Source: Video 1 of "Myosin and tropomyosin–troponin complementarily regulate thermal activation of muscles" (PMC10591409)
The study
The authors use an infrared laser (1,455 nm) focused through the microscope objective to warm isolated muscle myofibrils, and purified muscle filaments moving on myosin, and ask how temperature affects the contractile machinery with and without calcium.

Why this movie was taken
It is the example recording for the isolated myofibril experiments. A fast skeletal myofibril from rabbit psoas muscle, skinned with detergent, lies on glass in relaxing solution (pCa 9, almost no free calcium, ATP present). Single-panel phase-contrast view, no fluorescent marker; Z-disk positions along the myofibril were used to measure sarcomere length. The solution is at 25°C before heating. The laser is used at its high level for 2 s, focused at a point marked by a yellow circle (not visible in the first and last frames, so probably shown only during heating). The temperature rise at the centre of the myofibril is 17.1°C. Filmed at 30 frames per second; printed clock 0 to about 9.9 s. Scale bar 10 µm.

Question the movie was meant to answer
Does local heating in relaxing solution affect the sarcomeres of the myofibril, and how do they look before, during and after the laser is on?

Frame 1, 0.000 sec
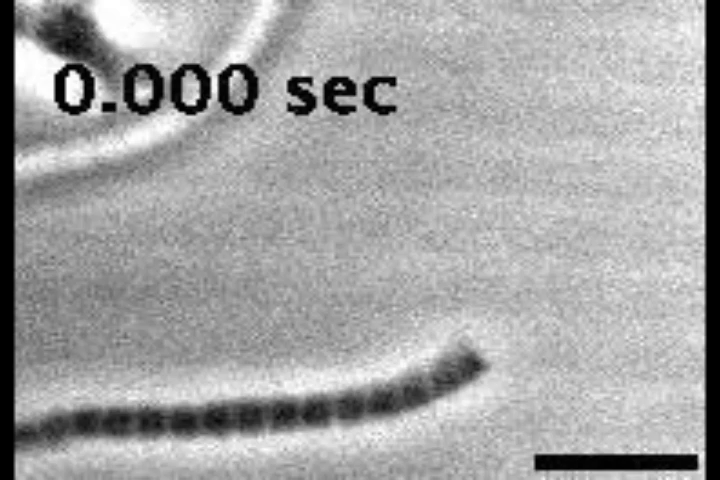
The preparation is the contractile machinery of a single rabbit psoas myofibril, a chain of sarcomeres joined end to end at Z-disks. In each sarcomere, myosin thick filaments interdigitate with actin thin filaments carrying troponin and tropomyosin, while titin links the thick filaments to the Z-disks and acts as a spring. Detergent has removed the membranes, so the bath, not the sarcoplasmic reticulum, sets calcium. In living muscle, calcium binding to troponin lets tropomyosin move off the myosin-binding sites; ATP-driven heads then pull the thin filaments inward and sarcomeres shorten. At pCa 9 that switch should be off, with many heads also held in resting states on the thick filament. The laser will ask whether warmth alone, from 25°C to about 42°C, can loosen this inhibition with almost no calcium present.

Before heating, the myofibril appears relaxed and structurally intact: dense, protein-rich A-bands alternate regularly with paler I-bands, repeating about every 1.9 µm against the scale bar, a short, unstretched length with substantial filament overlap. One end is visible and gently curved, with no obvious contracted clumps along the chain. That end is probably free or loosely attached, so active force could show up as shortening, though a single frame cannot establish this.

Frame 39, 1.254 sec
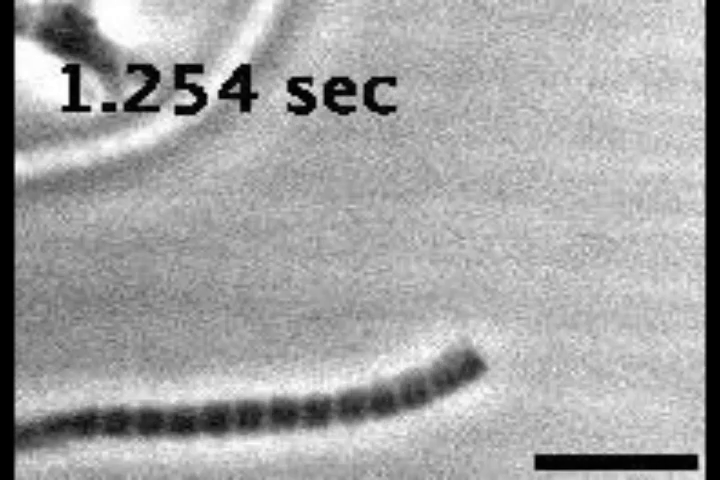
The myofibril remains relaxed through this first 1.25 s: the sarcomeres keep their spacing of about 1.9 µm, the A-band and I-band pattern persists, and the free-looking tip neither retracts nor swings. No heating marker has appeared, so this is probably still the 25°C baseline. The machinery has ATP and filament overlap, yet no net sliding is visible, as expected if troponin and tropomyosin are blocking productive myosin binding.

Stillness does not mean the motors are idle. In other relaxed skinned fibres, myosin heads keep hydrolysing ATP slowly, over seconds to minutes per cycle, without generating appreciable force. The absence of waves or progressive shortening also argues against calcium contamination or ATP depletion here. The steady tip weakens the idea that it is hanging freely in solution; light contact with the glass is likely, and could resist any later shortening. Any clear length change during heating can now be judged against this stable baseline.

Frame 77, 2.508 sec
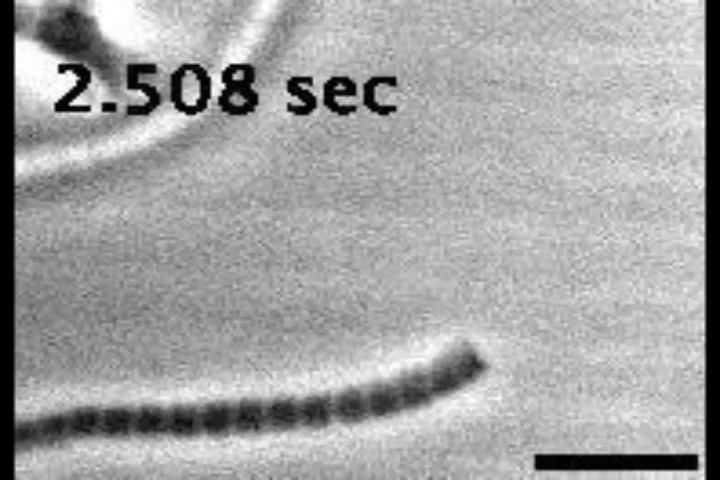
The myofibril is still relaxed: through 2.5 s its sarcomeres keep an average repeat of about 1.9 µm, steady to better than 0.01 µm, and the free-looking end holds its place and curve. No heating marker has appeared, so this is probably still the 25°C baseline. The bands also stay equally crisp in the middle and toward the tip, so filament overlap is not changing anywhere along the visible chain.

The longer quiet period adds one useful point. Under partial activation, myofibrils in other studies can show spontaneous sarcomere oscillations; none is visible here, which fits thin filaments held firmly off rather than hovering near their activation threshold. At this length titin in psoas sarcomeres probably carries little tension, so little passive recoil would be expected to mimic contraction once heating starts.

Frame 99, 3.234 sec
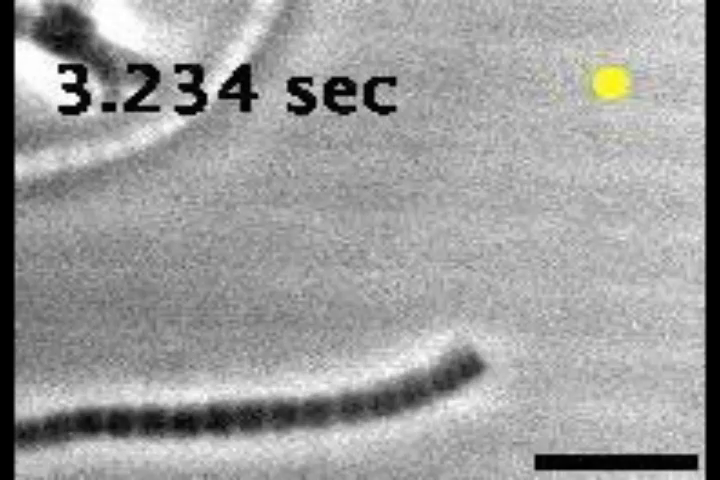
The myofibril has begun to shorten almost as soon as heating starts. The laser marker appears at 3.168 s, so the filaments have been warm for less than 0.1 s, yet the bands farthest from the tip have already moved toward it by about 0.15 to 0.2 µm, while bands nearest the tip barely move. Shared along the chain this is only about 1% per sarcomere, too little to notice by eye and small enough that heat-bent light paths in the water could contribute.

The focus lies in solution nearly 20 µm from the tip, so heat reaches the myofibril through the water, which should take only milliseconds. The A-band and I-band striations soften all along the chain at once, most likely a heat-induced focus shift rather than loss of sarcomere alignment.

If the shift is real sliding, warmth has let some myosin heads bind within tens of milliseconds. In other work, heating partly detaches or reshapes the troponin-tropomyosin strand (PMC7179743). Release of resting heads is a weaker candidate, since in relaxed psoas fibres warming toward 35°C stabilises their folded state (PMC7802359). Continued shortening over the following frames would confirm activation.

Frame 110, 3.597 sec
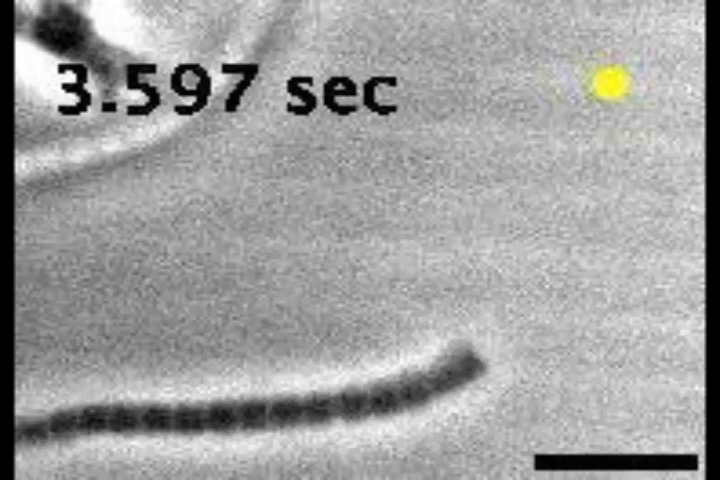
The sarcomeres are shortening slowly and steadily after about 0.45 s of warming, even though calcium is almost absent. Their average repeat has fallen from 1.89 to about 1.85 µm, roughly 2%. The loss adds up along the chain: Z-disks near the tip hardly move, while those about 20 µm away have slid nearly half a micrometre toward it. That pattern is expected when many sarcomeres in series each shorten a little against a nearly fixed end. Continued movement at a constant temperature makes a purely optical shift unlikely.

The striations stay as soft as when heating began, with no clumps or travelling wave, so the machinery is activated weakly and along the whole chain. Each half-sarcomere slides at only about 0.05 µm/s. In motility assays near 41°C at pCa 9, thin filaments with cardiac troponin run at about 14 µm/s on skeletal myosin fragments (PMC7179743). Here, most thin filaments probably remain blocked, with few heads pulling against glass contact and the sarcomeres' own resistance.

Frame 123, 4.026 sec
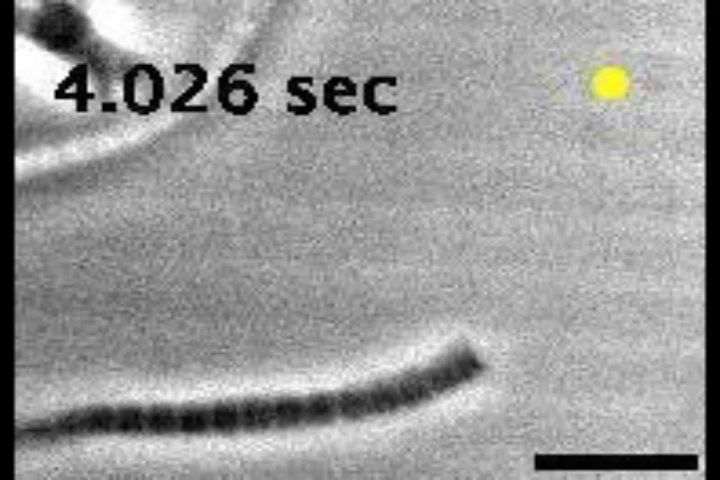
The myofibril keeps shortening after roughly 0.9 s of warming. The average sarcomere repeat is now about 1.80 µm, nearly 5% below rest, and Z-disks about 20 µm from the tip have been drawn almost 1 µm toward it. The tip stays in place, so the whole displacement comes from filaments sliding between tip and far end. No contraction wave or clump forms; the bands become less distinct, as expected partly from narrowing I-bands and partly from heat-shifted focus.

At the end of the visible chain farthest from the tip, the myofibril looks thinner and paler. None of the measurable sarcomeres is stretched, so this is unlikely to be weak sarcomeres giving way to strong neighbours. More probably the inward pull brings a thinner part of the myofibril into view, perhaps also tilted out of focus.

The rate, about 0.1 µm/s per sarcomere, has hardly changed since the start. Steady sliding suggests warmth quickly sets a low level of activation, with a small, fairly constant number of heads cycling against drag.

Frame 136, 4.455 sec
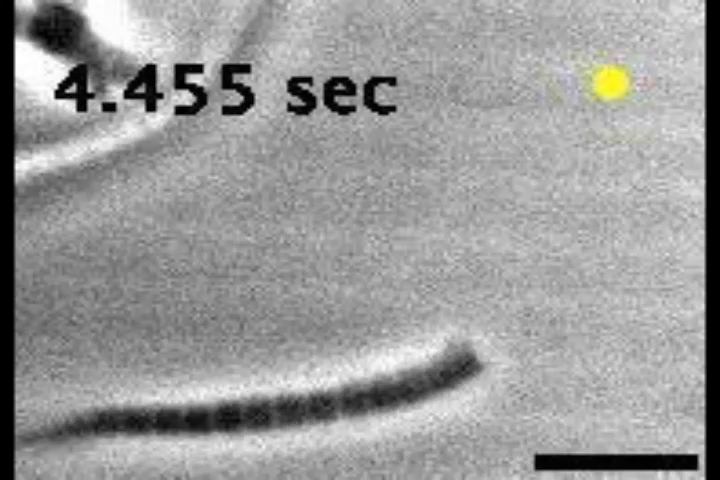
The myofibril continues its slow, ordered shortening after about 1.3 s of warming. The average sarcomere repeat is now close to 1.77 µm, about 6.5% below rest, and every measurable sarcomere has become shorter. The tip still holds, and the Z-disks farthest from it have moved inward by about 0.4 µm since 4.026 s. There is no sudden twitch, travelling wave or sign of sarcomeres yielding, so the whole chain is taking part at a similar pace.

The thin, pale stretch at the far end reaches further toward the tip by well over this 0.4 µm. Part of that is therefore not sliding; the end is probably also lifting or tilting out of focus.

A-band and I-band striations persist through the middle, so the filament lattice remains ordered rather than heat-damaged. The slow pace fits a small fraction of myosin heads reaching actin past a loosened tropomyosin block, and pulling against glass contact and the increasing compression of the sarcomeres' elastic elements.

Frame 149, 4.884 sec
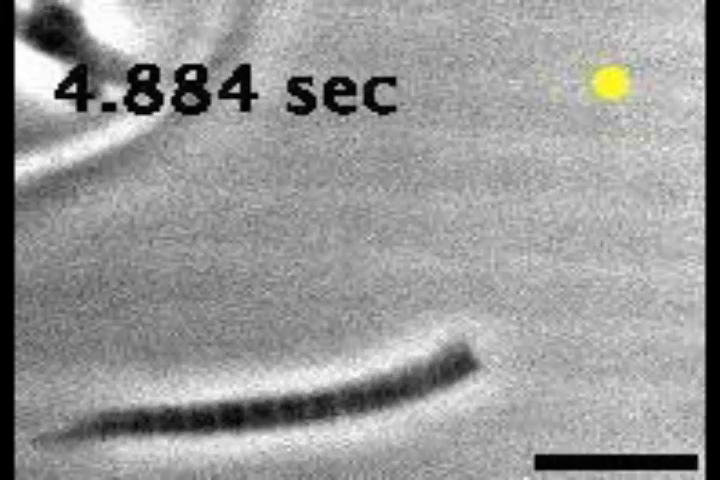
The myofibril is still shortening actively after about 1.7 s of warming with almost no calcium. The average sarcomere repeat has reached about 1.73 µm, nearly 9% below rest, and the Z-disks farthest from the tip have moved in by another 0.4 µm while the tip has given way by at most about 0.1 µm. A tapered dark end has now come into view.

That visible end has travelled nearly 2 µm since 4.455 s, several times more than the sarcomeres beside it have shortened. It therefore cannot be read as contraction alone: the thin end is probably also fading as it tilts or lifts out of focus, or coming loose from the glass.

The bands themselves give the real speed, about 0.09 µm/s per sarcomere or 0.045 µm/s per half-sarcomere, almost unchanged through heating and far below the several µm/s of unloaded, fully activated fast fibres. Heat has probably loosened tropomyosin's block only partly, letting a few myosin heads cycle against glass drag and the resistance of the lattice.

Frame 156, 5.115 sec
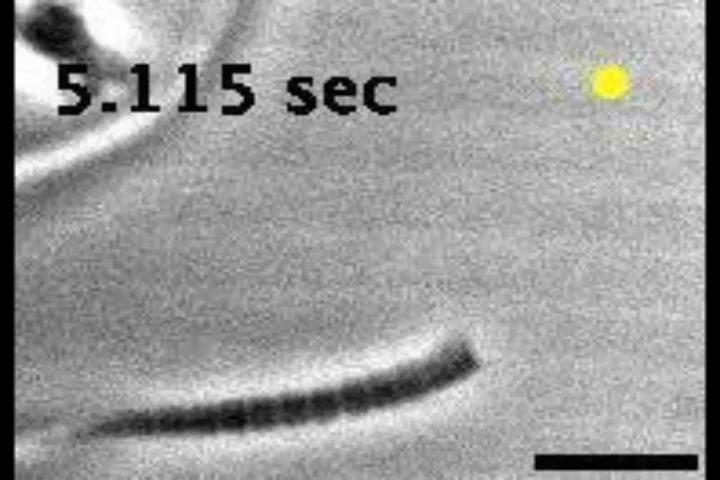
The sarcomeres shorten only slightly further and then level off near the end of heating. Their average repeat reaches about 1.72 µm by 5.0 s, roughly 9% below rest, and stays there to 5.115 s with the marker still on. The machinery is therefore not accelerating, which gives no support to growing cooperative activation. A pause of about 0.1 s is too brief to say that active pull and opposing forces have balanced.

The tapered dark end nevertheless jumps inward by about another micrometre, while Z-disks in the measurable chain move no more than about 0.1 µm. So the thin end is not being drawn in by sliding filaments. It is probably lifting out of focus or coming off the glass, and the faint strand now visible beyond it may be the continuing myofibril seen out of focus.

Striations survive along the chain, though they are faint, so the lattice is contracting in order rather than collapsing. Cooling will show whether the shortened state depends on continued warmth.

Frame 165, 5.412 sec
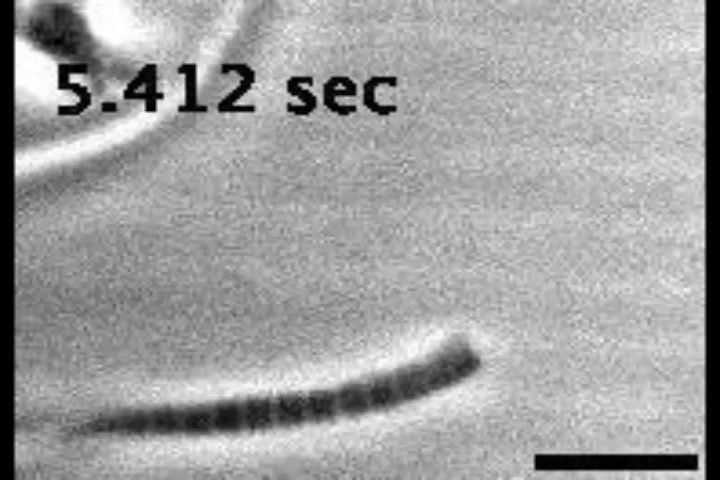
The myofibril stops shortening as soon as heating ends and begins to relax within a few hundredths of a second. The marker is gone by 5.148 s, and the average sarcomere repeat rises from 1.72 to about 1.765 µm by 5.25 s, then changes little to 5.412 s. The bands slide outward all along the chain, more with distance from the tip, while the tip stays within about 0.1 µm; the far taper moves out by about half a micrometre. Shortening therefore depended on continued warmth, which argues against calcium leakage or ATP depletion, since neither would end with the laser.

The solution should cool within milliseconds, so the thin filaments probably switch off again and heads detach using the ATP present. This first recoil is several times faster than the shortening was, as expected if compressed elastic elements push back once most heads let go; loss of the warm water's optical distortion could add a little to it. The bands also sharpen at once, but the sarcomeres remain about 6 to 7% shorter than before heating. A shortening that outlasts the heat cannot be only a thermal focus effect.

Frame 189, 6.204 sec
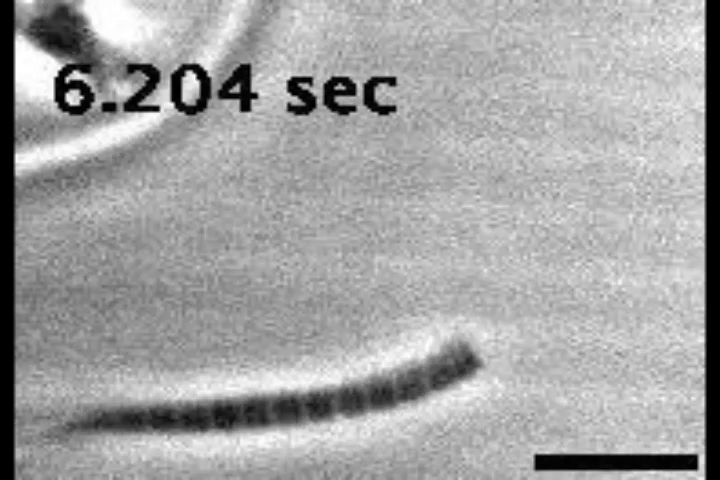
The sarcomeres keep re-lengthening, but slowly and incompletely. Over 0.8 s their average repeat creeps from about 1.77 to 1.79 µm, and the taper moves outward by roughly half to one micrometre while the tip stays put. Every measurable sarcomere takes part, so this is recovery along the chain and not only an effect at the end. They remain about 5% shorter than at rest.

In other work, fast myofibrils switch off quickly once activation is removed, so few heads are probably still pulling. The slow tail more likely reflects feeble restoring forces: compressed titin and lattice push back less as sarcomeres approach rest, and friction with the glass could stall them. A few heads still attached would slow re-lengthening too, and the frames cannot separate these causes.

The striations stay regular with no clumped sarcomeres, so the heated lattice remains ordered. They are still less crisp than before heating, as expected if the I-bands remain narrower or the far part lies slightly out of focus.

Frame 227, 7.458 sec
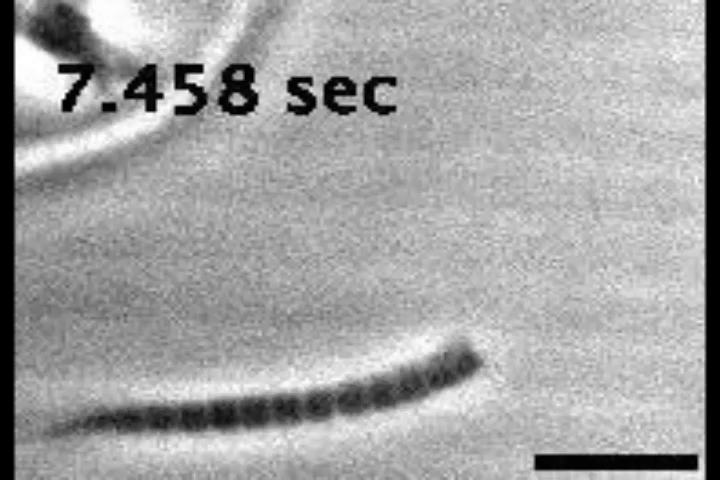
The myofibril's re-lengthening has almost stopped by now, about 2.3 s after heating ended. The average sarcomere repeat gains only about 0.01 µm over this interval and sits near 1.805 µm, so the sarcomeres remain some 4 to 5% shorter than before heating. About half of the shortening has been recovered. The deficit is shared by all the measurable sarcomeres, from near the tip to the far part of the chain, so it is not just one end failing to return.

With no rebound contraction or oscillation, the thin filaments are probably switched off again at 25°C. The remaining shortness then suggests that restoring forces became too weak to push the chain back against the glass: near slack length, compressed titin and the lattice offer little push. Altered filaments or a few persistent bridges remain possible.

The far taper shifts outward by no more than a few tenths of a micrometre. The regular bands argue against gross lattice damage, but this recovery is partial, not complete.

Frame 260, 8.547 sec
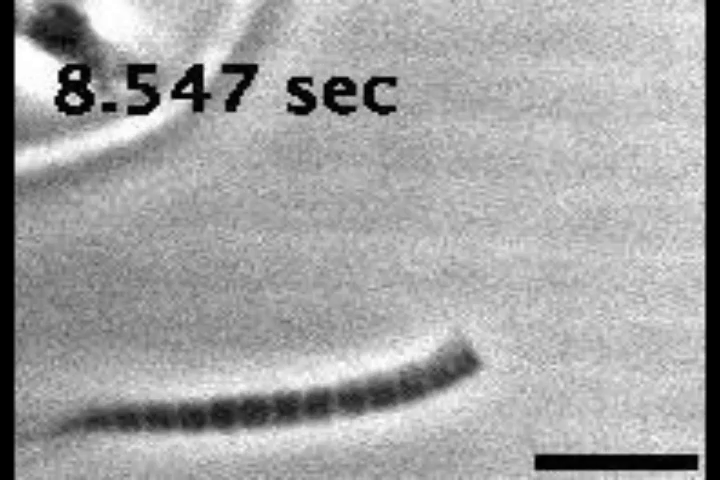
The myofibril is now nearly still, about 3.4 s after heating ended, but it rests at a shorter length than before. Its sarcomeres keep a regular repeat of about 1.81 µm, some 4% below the starting 1.89 µm, and the tip stays in place. The far taper gains a few tenths of a micrometre and darkens slightly.

No second contraction or oscillation appears, so tropomyosin is probably blocking the thin filaments again at 25°C, with ATP keeping most heads detached. Why the sarcomeres stay short is not shown. Most probably titin and the compressed lattice provide too little force near slack length to overcome glass friction, or parts of the chain have stuck to the glass in new positions. A few slowly cycling heads could also balance a weak restoring force without further shortening, so stillness alone does not exclude them. The movie thus shows that active shortening switches off with cooling, while length recovers only in part.

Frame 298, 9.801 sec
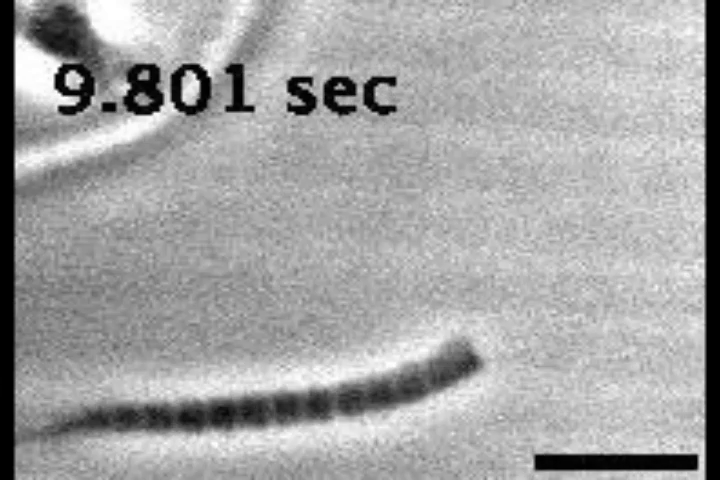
The myofibril stays quiet through the end of the recording, about 4.65 s after heating stopped. Its sarcomeres hold a regular repeat of about 1.81 µm and the tip stays in place, so they have regained only a little over half of their lost length and remain roughly 4% shorter than at rest. At the far end the taper darkens and shows about 0.4 to 1 µm further outward. Nearby bands barely move, so this is probably the thin end settling back into focus or onto the glass.

This long quiet period with ATP present and almost no calcium fits tropomyosin blocking myosin again at 25°C, and makes a lasting loss of this inhibition unlikely. Taken together, the movie supports warmth partly activating the sarcomeres, an activation that ends with cooling. A loosened troponin-tropomyosin block is the likelier cause, because warming toward 35°C tends to stabilise rather than free resting heads in relaxed psoas fibres (PMC7802359), although no marker here reports either.

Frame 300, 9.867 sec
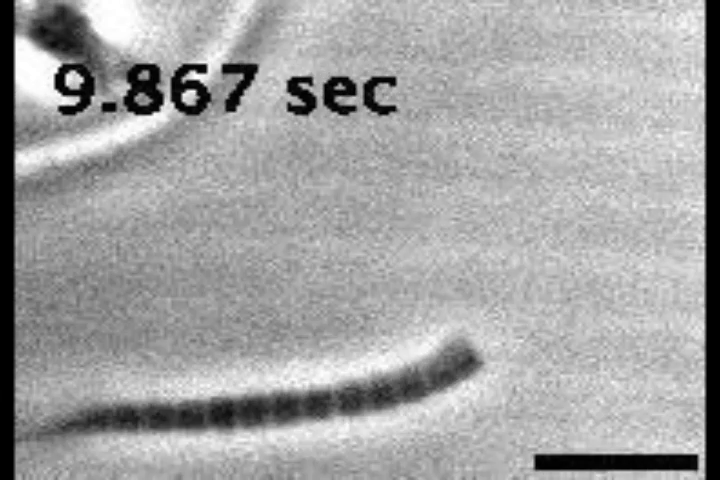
The myofibril does not visibly change over these last 0.07 s. Its sarcomeres keep their regular repeat of about 1.81 µm, still roughly 4% below the starting length, the tip stays in place, and the far taper shifts no more than flicker between neighbouring frames. The recording therefore ends with the contractile machinery quiet, about 4.7 s after heating stopped, which fits thin filaments switched off at 25°C.

One limit on my earlier reading is that this quiet ending shows inhibition has returned, but relaxed sarcomeres cannot show whether every myosin head and regulatory protein came through heating intact. Heads that had lost their motor activity would also be still. The ordered bands argue against gross damage, but a second heat pulse or added calcium would be needed to test whether the myofibril can still contract as well as before.

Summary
In this skinned rabbit psoas myofibril, myosin can slide actin filaments only when troponin and tropomyosin expose the binding sites. With almost no calcium, that switch should be off. From 0 to about 3.1 s the sarcomeres stayed relaxed at a repeat of 1.89 µm. Heating ran from about 3.17 to 5.12 s. The sarcomeres began to shorten within about 0.1 s and continued steadily to 1.85 µm at 3.597 s, 1.80 µm at 4.026 s and 1.72 µm near 5.0 s, about 9% below rest. Shortening stopped once heating ended, and a quick partial recoil followed to about 1.77 µm by 5.412 s. Slow recovery then levelled off near 1.81 µm, still about 4% short, at 9.867 s. Warmth probably loosened tropomyosin's block. In a companion movie, reconstituted thin filaments on myosin at pCa 9 also move during the same level of heating and stop afterwards, without a thick-filament lattice, which supports this.

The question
Yes: local heating in relaxing solution shortens the sarcomeres. They are regular and relaxed before heating (0.000 s, 1.89 µm), already shorter early in heating (3.597 s), shortest late in heating (5.0 s), and partly re-lengthened afterwards (7.458 and 9.867 s, 1.81 µm). Every measurable sarcomere takes part, and the bands persist throughout, so the lattice contracts in order and shows no gross damage. The activation ends with cooling, but only a little over half of the lost length returns within the recording. The far tapered end moves more than the sarcomeres beside it, probably because it lifts or leaves focus, so it overstates contraction. The movie does not show which protein responds to heat.

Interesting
1. Shortening starts almost at once but proceeds at only about 0.045 µm/s per half-sarcomere, with no acceleration. In motility assays near 41°C at pCa 9, thin filaments with cardiac troponin slide at about 14 µm/s on skeletal myosin fragments (PMC7179743). Few active heads, glass drag or resistance of the compressed sarcomere could explain the gap. I am sure of the rate, less sure of the cause. Measure force in myofibrils held at both ends, and repeat with less sticky glass.

2. Recovery has a fast step of about 0.1 s, then a slow tail, and stalls with all sarcomeres about 4% short. Weak restoring forces near slack length, sticking to the glass, or a few persistent bridges could explain this. I am fairly sure of the deficit, unsure of its cause; optical distortion may contribute to the fast step. Gently stretch the myofibril after cooling, or repeat the pulse.

3. The sarcomeres lie roughly 18 to 40 µm from the laser focus, yet they shorten together, with no wave and no clear difference along the chain. Companion-movie captions give a rise of 17, 16 and 14°C at 10, 30 and 50 µm, so the chain probably differs by only about 2°C. I have moderate confidence, because single-sarcomere values scatter by a few percent. Use a steeper gradient to find each sarcomere's threshold.

